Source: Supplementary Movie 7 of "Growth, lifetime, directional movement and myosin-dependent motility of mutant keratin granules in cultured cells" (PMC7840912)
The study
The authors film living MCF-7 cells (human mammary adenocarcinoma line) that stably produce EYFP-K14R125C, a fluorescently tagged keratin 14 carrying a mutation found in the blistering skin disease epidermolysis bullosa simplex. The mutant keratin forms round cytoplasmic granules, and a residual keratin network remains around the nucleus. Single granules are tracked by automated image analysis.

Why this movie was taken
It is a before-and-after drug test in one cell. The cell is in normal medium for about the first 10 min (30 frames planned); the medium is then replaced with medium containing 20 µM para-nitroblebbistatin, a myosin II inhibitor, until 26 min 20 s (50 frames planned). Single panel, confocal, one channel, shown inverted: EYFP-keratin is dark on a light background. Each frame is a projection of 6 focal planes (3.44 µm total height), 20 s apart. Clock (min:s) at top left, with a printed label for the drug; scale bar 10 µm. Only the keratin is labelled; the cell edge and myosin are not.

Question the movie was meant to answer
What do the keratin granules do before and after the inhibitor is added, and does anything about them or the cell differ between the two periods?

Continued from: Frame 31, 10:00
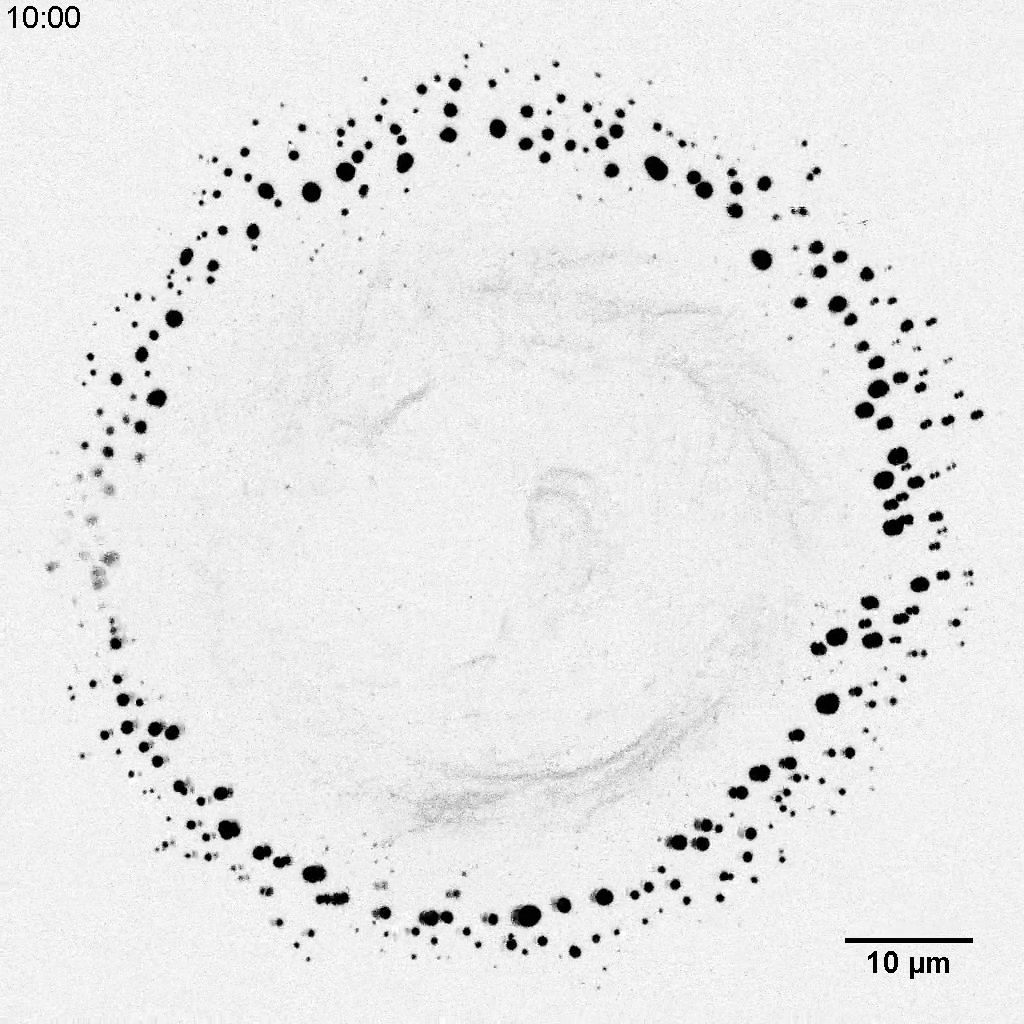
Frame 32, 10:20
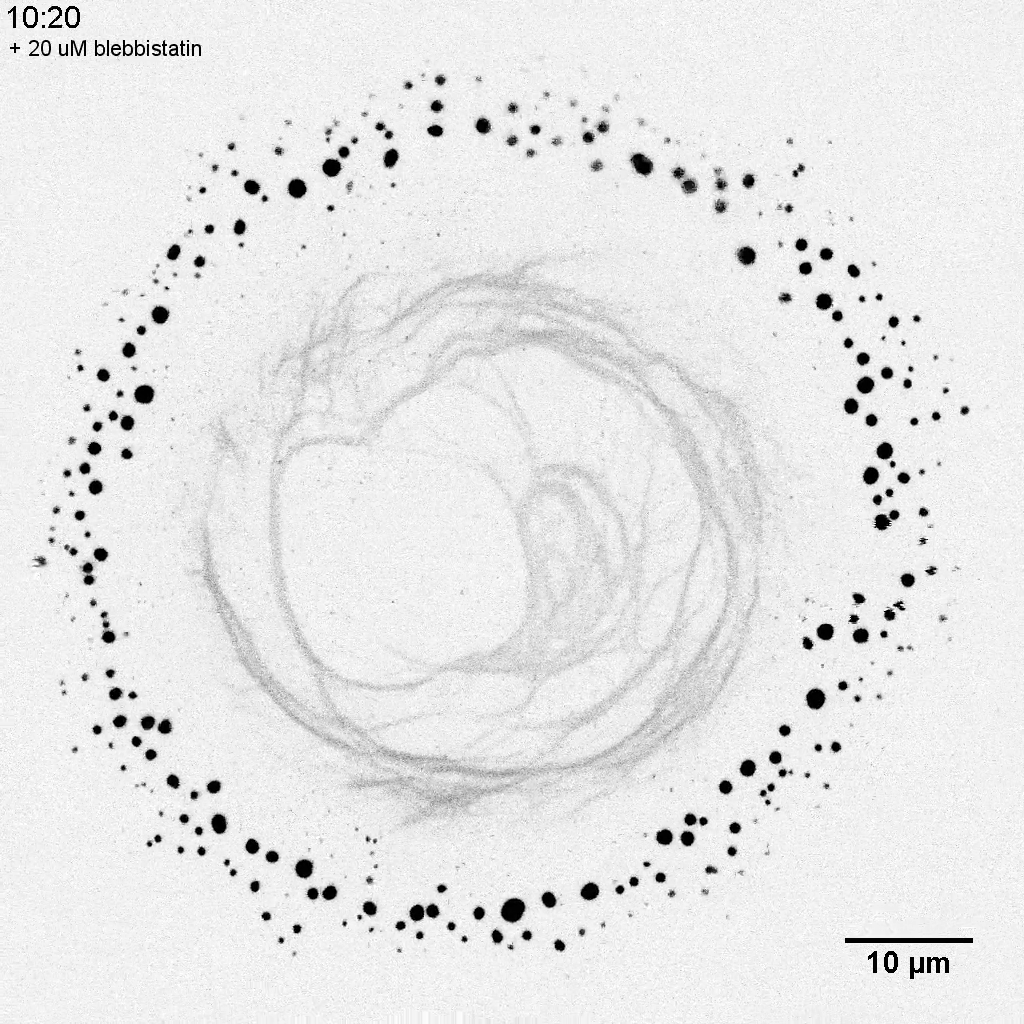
The cell enters the blebbistatin period with its keratin system intact, and no effect of myosin II inhibition can be seen yet. The perinuclear network is back within 20 s, its bundles encircling the keratin-poor region and matching the faint arcs that remained at 10:00. Doubled granules are single again, and those that had blurred are sharp. This supports the reading that the cell or focus shifted, since rebuilding a whole network and re-fusing so many granules this fast is implausible.

Granules all round the belt are displaced by roughly 1 µm in one common direction, toward the nucleus on one side and away from it on the other. That is movement of the whole cell relative to the microscope, probably from the medium exchange, so it says nothing about transport. A cluster of granules on one side turns pale together while largely keeping its size, which fits residual defocus better than dissolution. Drift measured over this interval would be unreliable; comparison with the baseline should begin once the position settles.

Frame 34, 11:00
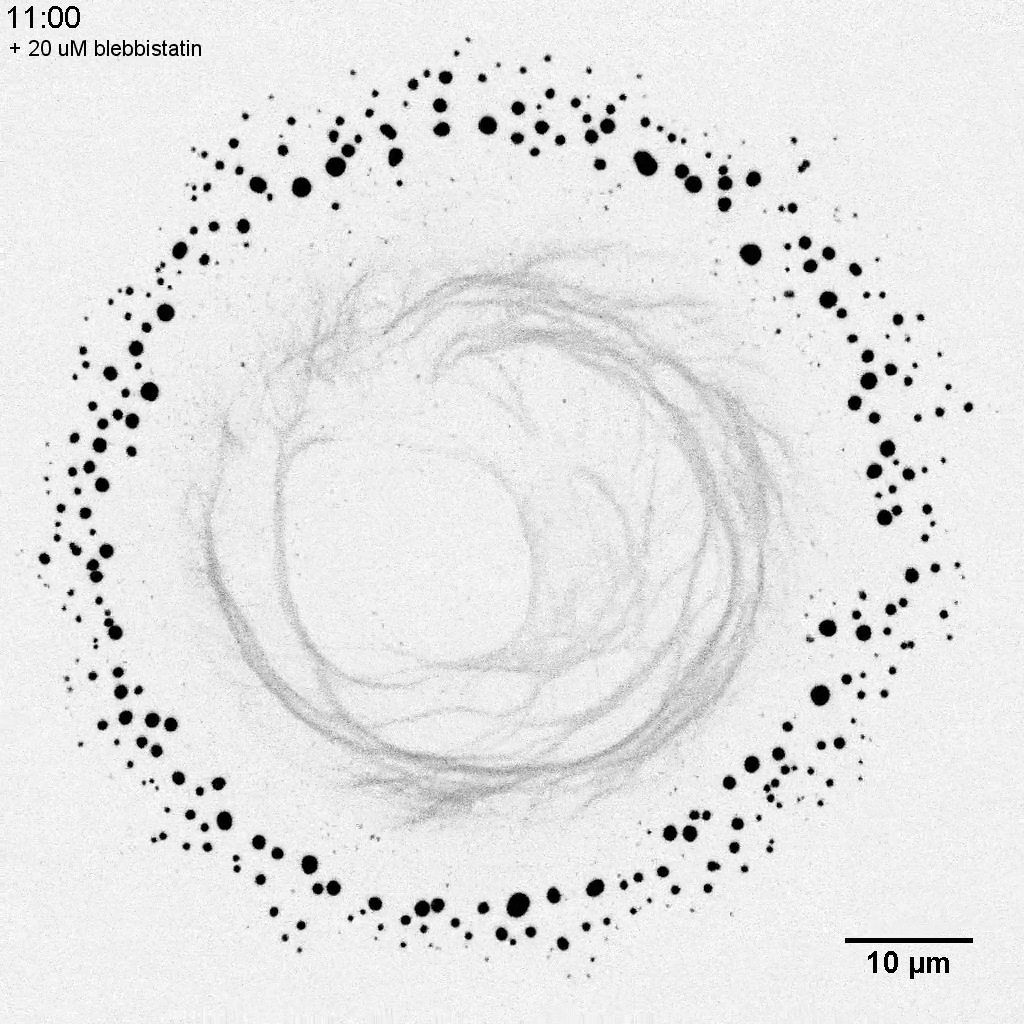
With the inhibitor newly present, the cell still moves, fuses and dissolves granules, but it already carries them inward more slowly. The whole belt shifts together by about 0.4 µm. Once that is discounted, granules all round the belt still converge on the nucleus, but only by about 0.1 µm in 40 s, roughly half the baseline of 0.2 µm. Averaging round the whole belt cancels a shift of the cell, so this slowing is probably real. A drop this abrupt fits rapid inhibition of myosin II, or a response to the medium exchange itself, better than gradual decline.

One granule beside a larger neighbour at the inner rim shrinks to a faint trace, while a touching pair in the outer belt merges into an elongated granule.

The pale cluster regains full density by 10:40, confirming it was out of focus. Many tiny outer granules appear in the same 20 s, and network loops beside the nucleus fade, then partly return. The imaged volume has probably moved nearer the substrate, so neither change yet shows a nucleation burst or network disassembly.

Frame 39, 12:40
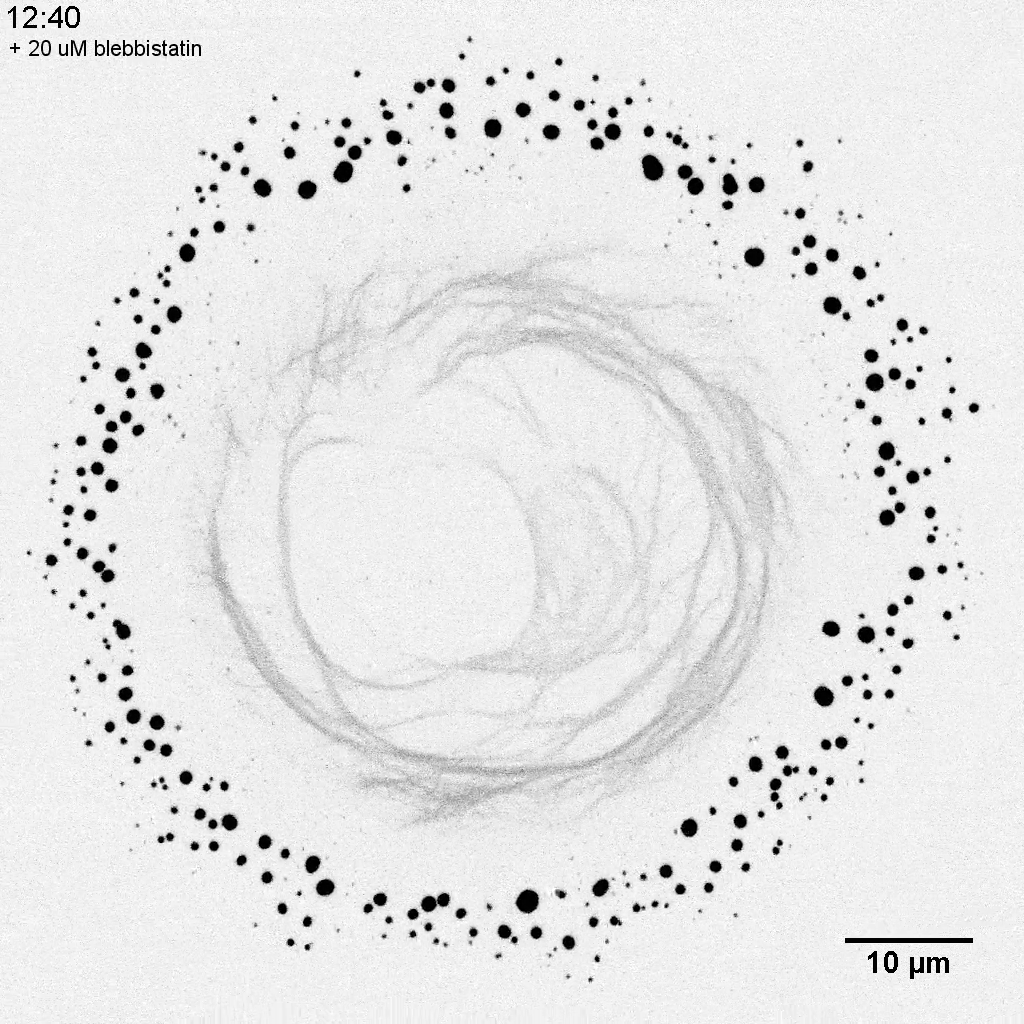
With the inhibitor present for about two minutes, the cell still dissolves and fuses granules, while inward transport stays clearly slower. Once a shared displacement of about 0.4 µm is discounted, granules move inward by only about 0.2 µm in 100 s on average, against about 0.5 µm at baseline. Weaker myosin II pulling on actin would explain this; the residual cell movement is too uniform to produce it.

Dissolution shows no sign of weakening. All round the inner rim, many medium granules shrink or vanish: one turns ragged by 11:40 and leaves only specks by 12:00, and one of the largest nearby visibly shrinks. New specks lie just inward, as at baseline. Disassembly therefore probably does not need full contractility.

Two medium granules merge by about 11:40 and round into a larger one, while another pair is still lobed, so fusion also persists. The network's main bundles hold their arrangement.

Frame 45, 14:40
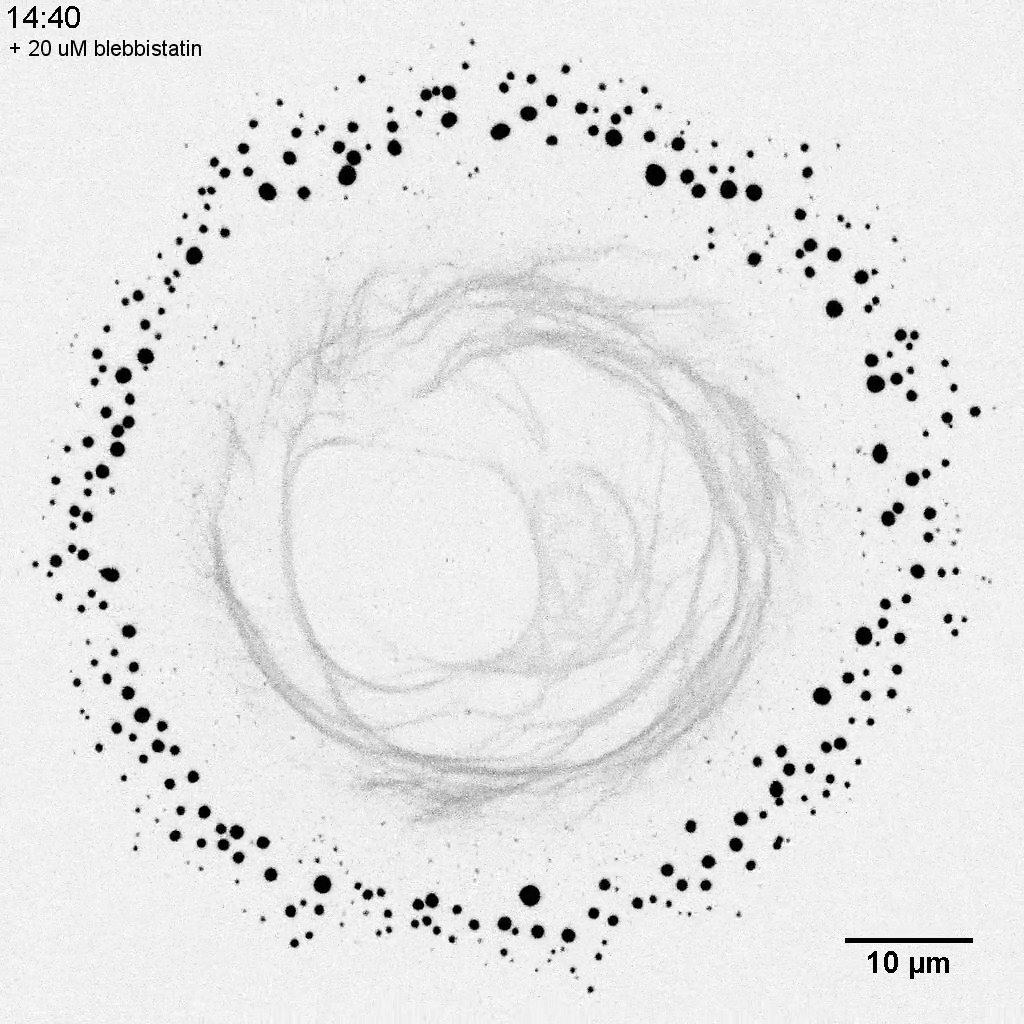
With the inhibitor present for about four minutes, the cell still runs the full dissolution and fusion steps, while inward transport looks slower but not stopped. After discounting a small shared shift, granules on opposite sides of the belt move inward by roughly 0.25 to 0.5 µm in 120 s, about half the baseline rate. The slowing therefore holds up over a longer interval. Actin assembly at the edge could keep pushing filaments inward with less myosin II pulling, though actin is unlabelled.

Dissolution keeps its baseline pattern. One medium inner granule shrinks by 13:40, is pale and ragged at 14:00 and is reduced to traces by 14:20, and specks appear inward of another that vanishes nearby. A larger granule across the cell goes the same way, and several others shrink.

Lobed pairs round up and neighbours merge, so granule contents still rearrange without full contractility. The perinuclear network barely changes, with no sign of relaxation or collapse.

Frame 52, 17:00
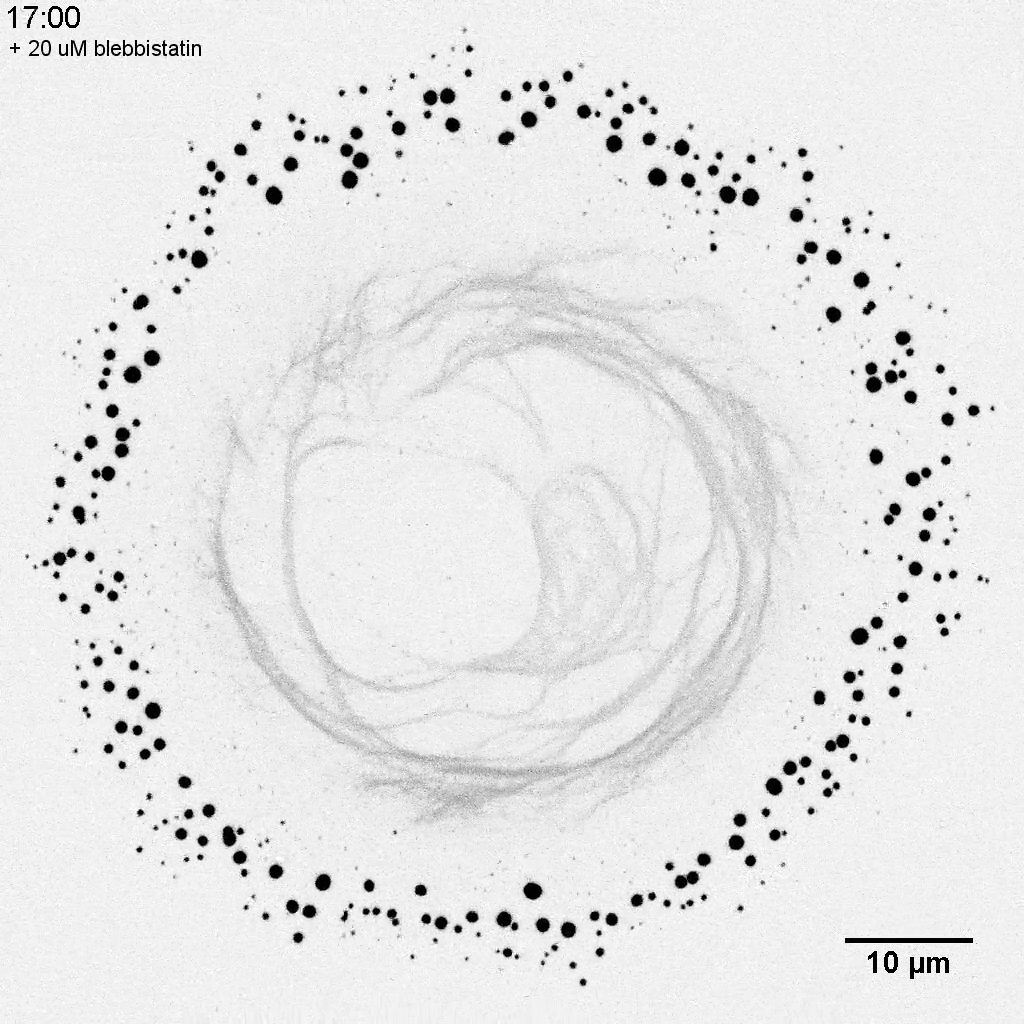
Nearly seven minutes into the inhibitor period, the cell still moves granules inward at a reduced rate while dissolution and fusion continue. Granules converge on the nucleus by about 0.3 µm in 140 s, half the baseline rate or less. The slowing has now persisted since the first minute of treatment, so reduced myosin II pull is a better explanation than cell movement, though actin flow itself remains unseen.

One small cluster separates the two fates. Its inner member shrinks to a trace by 16:40, while its two outer neighbours touch and form one lobed granule by 17:00. Just inward, another medium granule falls to specks by 16:40. Across the cell, a large inner-rim granule visibly shrinks after 16:00. Slower transport has therefore not stalled disassembly, at least for granules already near the inner rim. The rim itself now lies about 1 µm farther from the nucleus than before treatment.

Tiny granules have also appeared at the outer margin, so nucleation probably continues there. The network's main bundles keep their arrangement.

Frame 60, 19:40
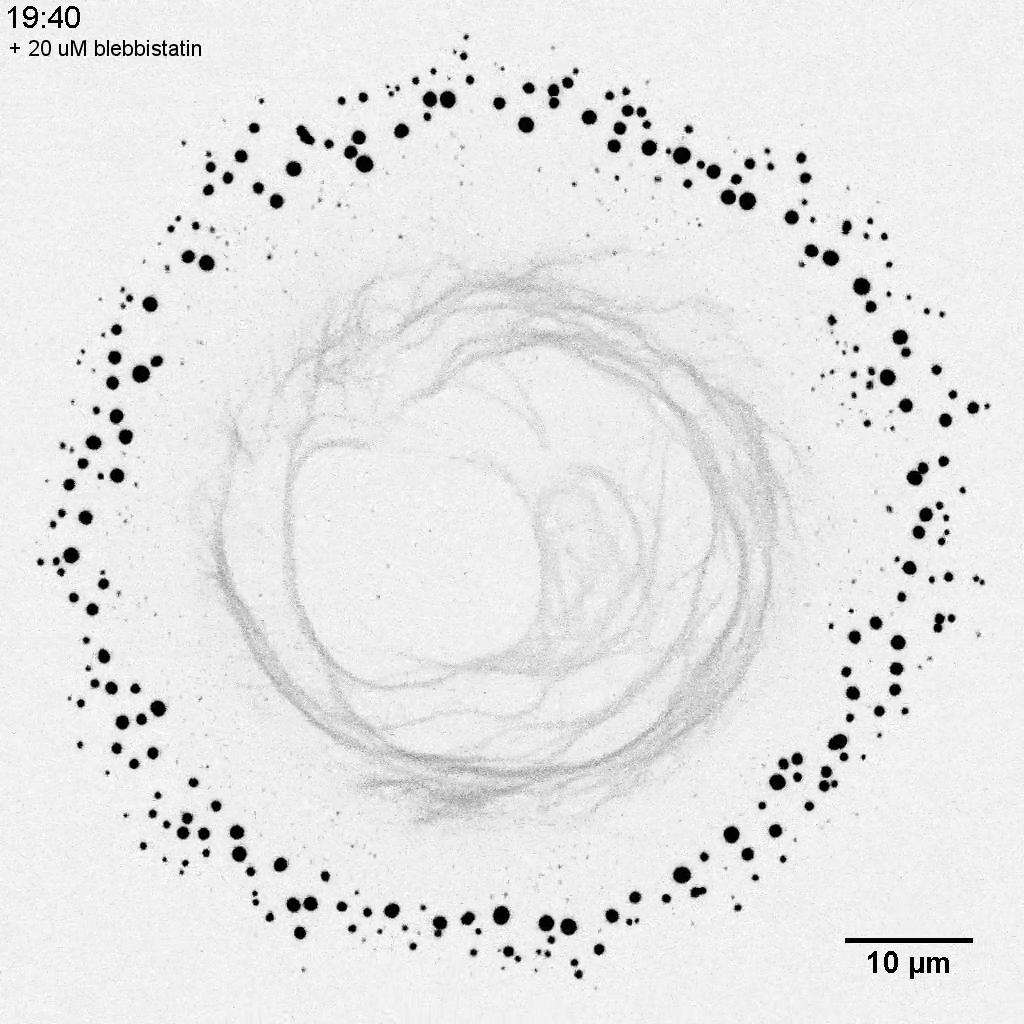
About nine minutes into inhibitor treatment, the cell still completely dissolves even its largest granules, while it carries the others inward slowly. On one side of the belt, a medium inner granule is pale and ragged by 18:20 and gone by 18:40. Close by, two members of a trio shrink away while the outermost persists, and a cluster of dark specks fills the area by 19:20, probably recondensed keratin. Farther along the rim, one of the largest granules loses area slowly up to about 18:00 and then ever faster, is ragged by 19:00 and is reduced to specks by 19:20. Another across the cell vanishes and leaves specks. Fewer very large granules now remain at the inner rim; slower resupply could explain this, but so could a chance cluster of dissolutions.

Inward movement averages about 0.35 to 0.4 µm in 160 s, half the baseline rate. The inner rim has moved outward to about 1.4 µm beyond its pre-drug position, all round the cell, so granules are dissolving before they travel as far. Fusion also continues: two touching granules become one larger granule, and another pair is still lobed. The perinuclear network stays in place.

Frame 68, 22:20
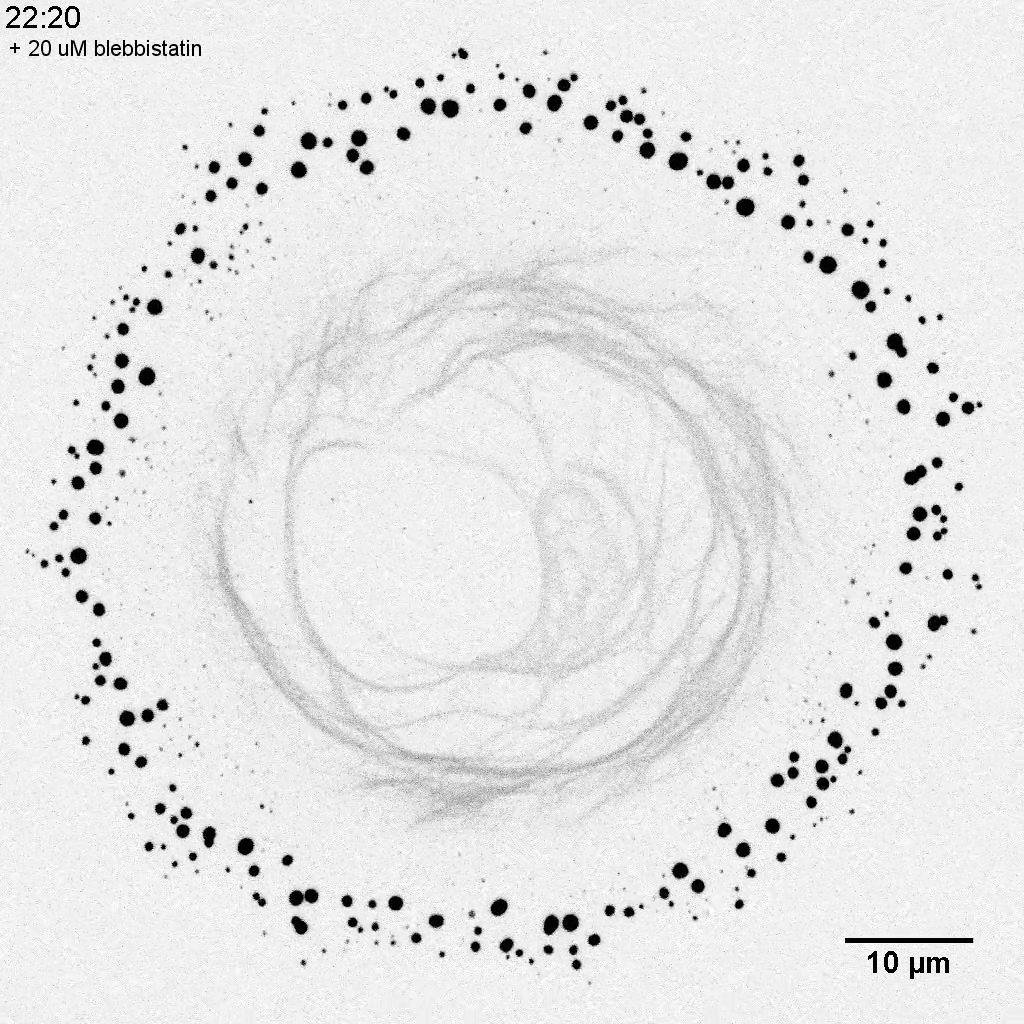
Nearly 12 minutes into the inhibitor period, the cell still completes dissolution and fusion, while inward transport stays slow without stopping. Averaged over opposite sides of the belt, granules move inward by roughly 0.3 to 0.5 µm in 160 s, still half the baseline rate or less. The slowing has therefore levelled off, as expected if actin flow continues with less myosin II pull.

Along one stretch of inner rim, several small and medium granules disappear in succession between 20:00 and 22:20. One shrinks visibly by 21:00, is a trace by 22:00 and then gone, while specks multiply inward of it and later thin out. The dark speck cluster from 19:20, across the cell, has also mostly gone, so keratin specks remain short-lived.

Elsewhere, a lobed pair has rounded into one large granule and other neighbours are touching or newly merged. This fusion keeps producing large granules, weakening my suggestion of failing resupply. The perinuclear network keeps its arrangement.

